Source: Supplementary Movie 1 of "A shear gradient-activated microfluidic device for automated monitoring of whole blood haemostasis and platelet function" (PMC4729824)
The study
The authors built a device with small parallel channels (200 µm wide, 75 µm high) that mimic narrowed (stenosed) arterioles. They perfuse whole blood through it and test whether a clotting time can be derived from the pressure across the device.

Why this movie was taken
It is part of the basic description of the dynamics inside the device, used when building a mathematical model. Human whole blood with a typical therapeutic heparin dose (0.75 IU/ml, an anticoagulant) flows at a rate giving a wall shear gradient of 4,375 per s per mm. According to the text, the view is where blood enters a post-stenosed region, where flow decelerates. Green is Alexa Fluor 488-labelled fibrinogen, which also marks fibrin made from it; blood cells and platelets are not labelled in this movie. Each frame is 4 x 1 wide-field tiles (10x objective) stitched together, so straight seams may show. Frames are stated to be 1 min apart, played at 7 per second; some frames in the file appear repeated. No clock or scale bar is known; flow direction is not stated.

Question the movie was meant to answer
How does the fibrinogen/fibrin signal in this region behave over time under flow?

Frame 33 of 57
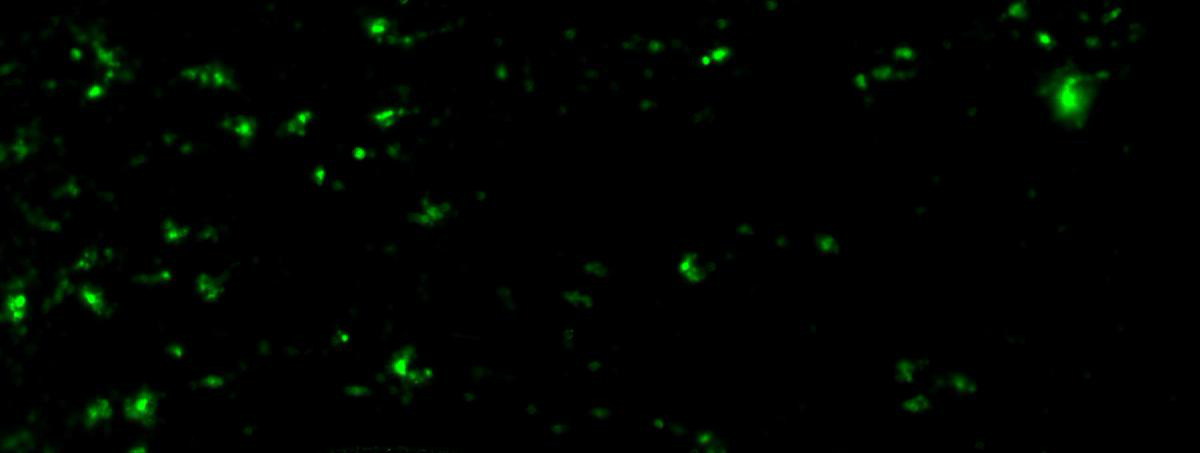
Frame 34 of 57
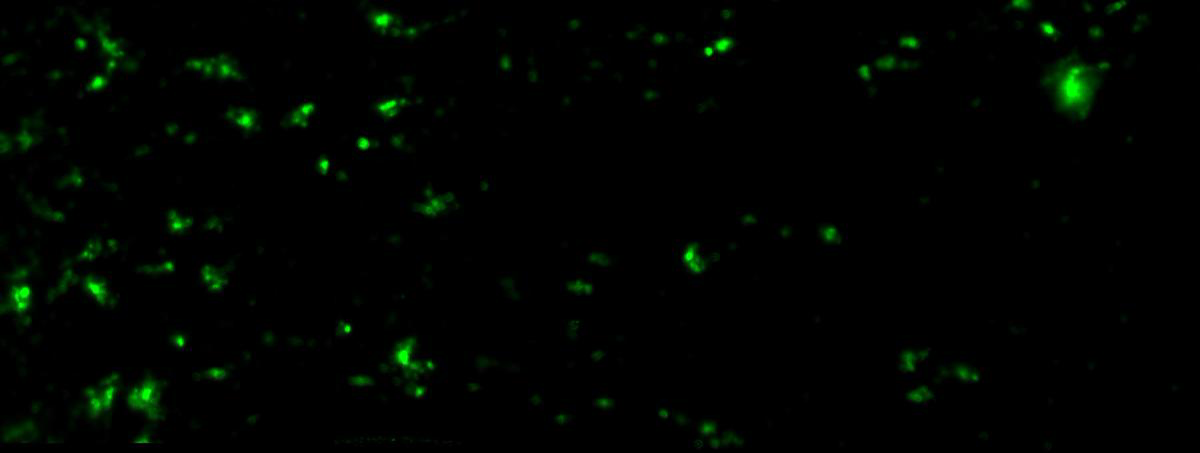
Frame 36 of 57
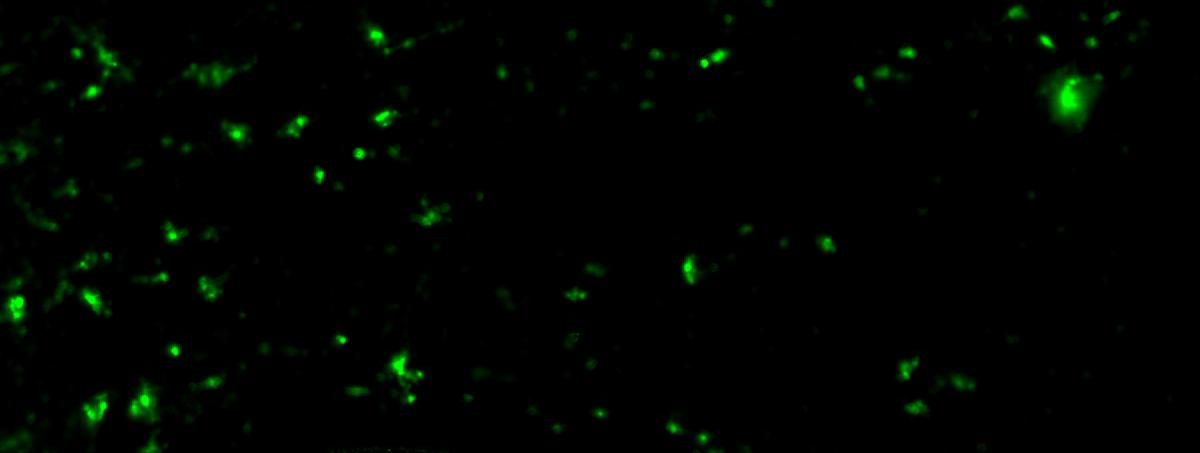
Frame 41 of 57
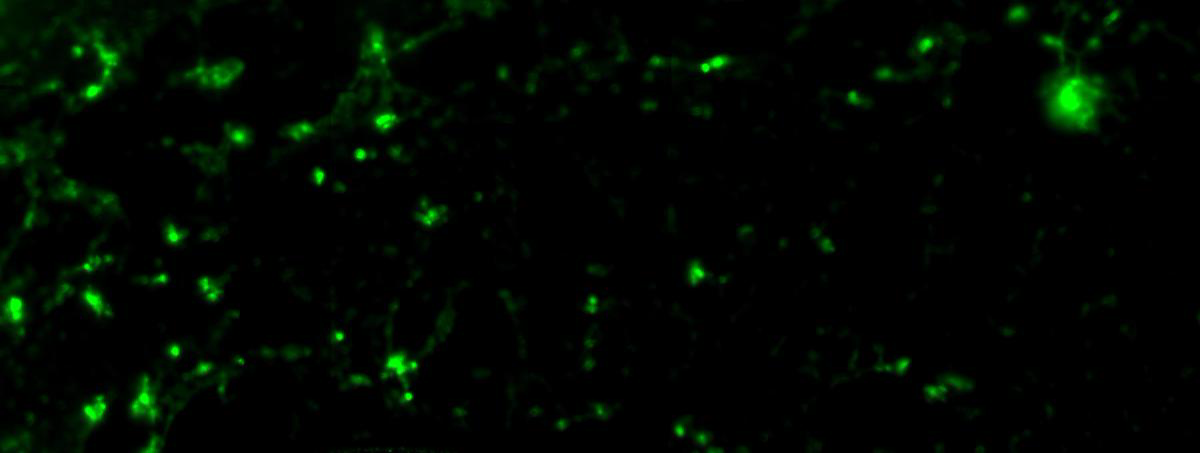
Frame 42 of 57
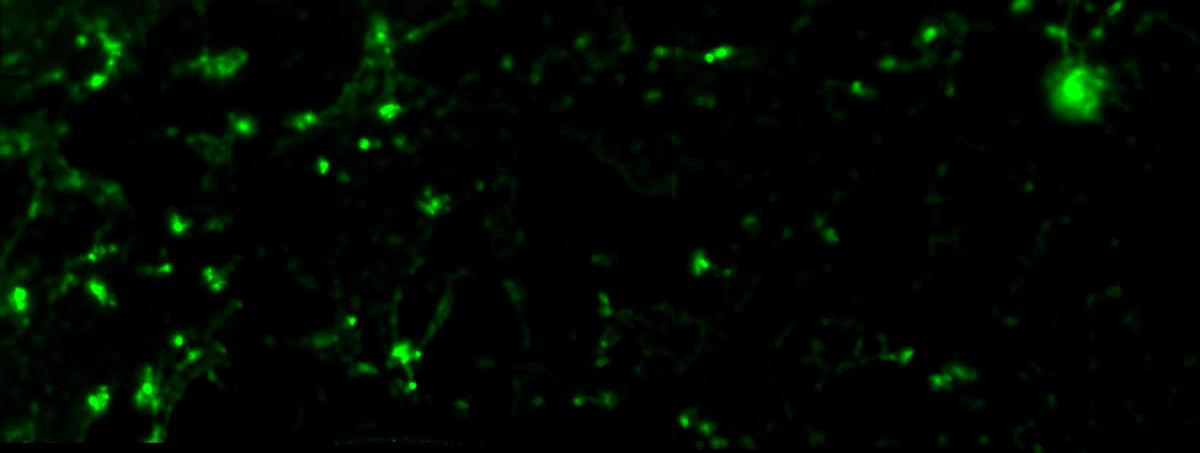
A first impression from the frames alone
Bridging begins abruptly after long isolation, and the first web is already a branched triangular structure that then persists. Aggregates persist as separate deposits through frame 36. In frames 37-38 a triangular web with its apex at the wall appears between several of them, and it keeps the same outline to frame 52. Other strands start in the same short interval. This switch-like onset is well before the field-wide burst, so there seem to be two thresholds. Inference: the first may be local thrombin exceeding heparin-boosted inhibition around close-packed aggregates, the second a global change.

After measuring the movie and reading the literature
Fibrin webs start together, before clot fills view
In one movie of flowing heparin-treated blood, faint fibrin webs between existing deposits began within two frames in 8 of 11 places checked, and about nine frames later a second, larger wave filled the view; a similar two-step course was already described in another flow assay.

What cannot be tested comes first: this is one movie with no flow trace, thrombin reporter, platelet channel or repeat. Timing and place are seen; cause is inferred.

Fibrinogen-labelled deposits mostly sit apart and then become joined by webs. In the triangle named by the first reader, signal is at the display floor in frames 30-36 and then 9, 17, 22 and 25 grey levels in 37-40, while nearby background does not change. Bright deposits keep their intensity and dim specks do not brighten, so this is not a display change; shape retention is near normal, so a large hidden time gap is unlikely. The core of the triangle persists to frame 52, with material added around it.

The triangle is not special. Newly lit area rises about sevenfold at frame 37, in 8 of 8 image columns relative to frames 31-36. Of 11 web areas, 8 start at 37-38, including sparse places near x~950 and 1070; the other 3 start at 41-42. Signal onset is abrupt but finished bridging is not: only 6 of 24 first-wave pairs join in 37-38. Some were never isolated: 13 of 117 pairs were joined at frame 36, and the triangle's lower-left partner appeared only at about frame 28-30. No wall can be seen.

There are two waves: 24 pairs join in 37-42, 4 in 43-45 and 65 in 46-50, with the same shape at two other thresholds. A 10% dip in most web areas at frame 43 may exaggerate the pause. Denser neighbourhoods tend to join earlier, but no effect is secure once distance, position and size are included. The proposed crowding threshold is therefore not shown.

The best reading is ordinary: thrombin near the surface becomes sufficient for fibrin around and between deposits, then a burst fills the field. Two waves do not prove two thresholds. A flow disturbance near frame 37 is a serious rival, since syringes were hand-agitated when pushed.

The paper pictures the web in its 50-min panel but describes one sigmoid, and its averaged plot is flat until about 50 min. The nearest known result, PMC3827262, reports fibrin around aggregates and then a field-wide burst in unheparinised blood on collagen and tissue factor. What remains is the near-synchronous start at separated places under heparin, in one movie. Fibrin imaging with simultaneous pressure and a thrombin reporter would separate a chemical switch from a flow change.

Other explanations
1. A flow change near frame 36-37 (pump, syringe agitation, or blockage of neighbouring channels): about 25%. For: onset at separated places together; syringes were agitated by hand every 2-3 min when pushed; flow-dependent switching of coagulation is modelled (PMC2823678). Against: deposits did not shift unusually at 37. Untested: no flow or pressure trace.
2. Missing time between frames making a gradual onset look abrupt: about 7%. For: by eye the 25- and 50-min panels resemble frames about 24-25 and 43-45, so frames and minutes do not map exactly. Against: growth stays high for 5 frames instead of one jump, and retained area at 37 is near normal.
3. Display clipping or rescaling as the whole cause: about 4%. For: background clipped to zero. Against: bright blobs and local background stable, dim specks not brighter. Clipping can still sharpen a real onset, and may hide a slow earlier rise.
4. Non-fibrin strands binding fibrinogen, such as heparin-DNA polymers (PMC6892814): about 4%. For: heparinised blood, strands on platelet aggregates. Against: those were seen with SYTOX, not labelled fibrinogen; webs here branch and keep brightening. Untested: no DNA stain.

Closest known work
Nearest: PMC3827262 (opened), whole blood with Alexa 488-fibrinogen on collagen-TF at 100 per s. Same: in controls fibrin forms slowly on and around platelet aggregates, then a secondary burst at about 3 min spreads over the field; starburst first, later fibres aligned with flow. Differs: recalcified blood, tissue-factor surface, no heparin, venous shear, 5 min. Left as new: only the near-synchronous start of webs at separated places and their frame-by-frame timing in heparinised blood, in one movie.
PMC13082137 (opened): simulation; denser platelet plugs gel earlier, within one plug rather than between deposits.
PMC7368055 (opened): time to first fibrin scored from fibres protruding from thrombi; no bridging or synchrony found.
PMC8745329 (opened): thrombi later surrounded by fibrin fibres; no two waves found in passages read.
PMC2823678 (opened): modelled steep dependence of clotting onset on flow.
PMC12938410 (opened): sigmoid fibrin kinetics with a lag; no spatial onset.
PMC6892814 (opened): heparin-DNA strands on platelet aggregates, a rival identity.

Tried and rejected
Gain or black-level rise at frame 37: rejected (dim specks are few and noisy). Stage/stitch jitter: corrected globally and locally. Large time gap at 37: not supported, not excluded. Local density as sole driver: sparse sites start at 37-38 and all adjusted effects have intervals reaching zero. Webs across flow and later fibres along it: looked likely by eye, but orientation was weak (R 0.10-0.31; web axis differed by about 12-30 degrees on the left), so not claimed. First pair script failed on syntax. The 11 areas were chosen by eye from later frames; the pixel, column and pair counts were not.

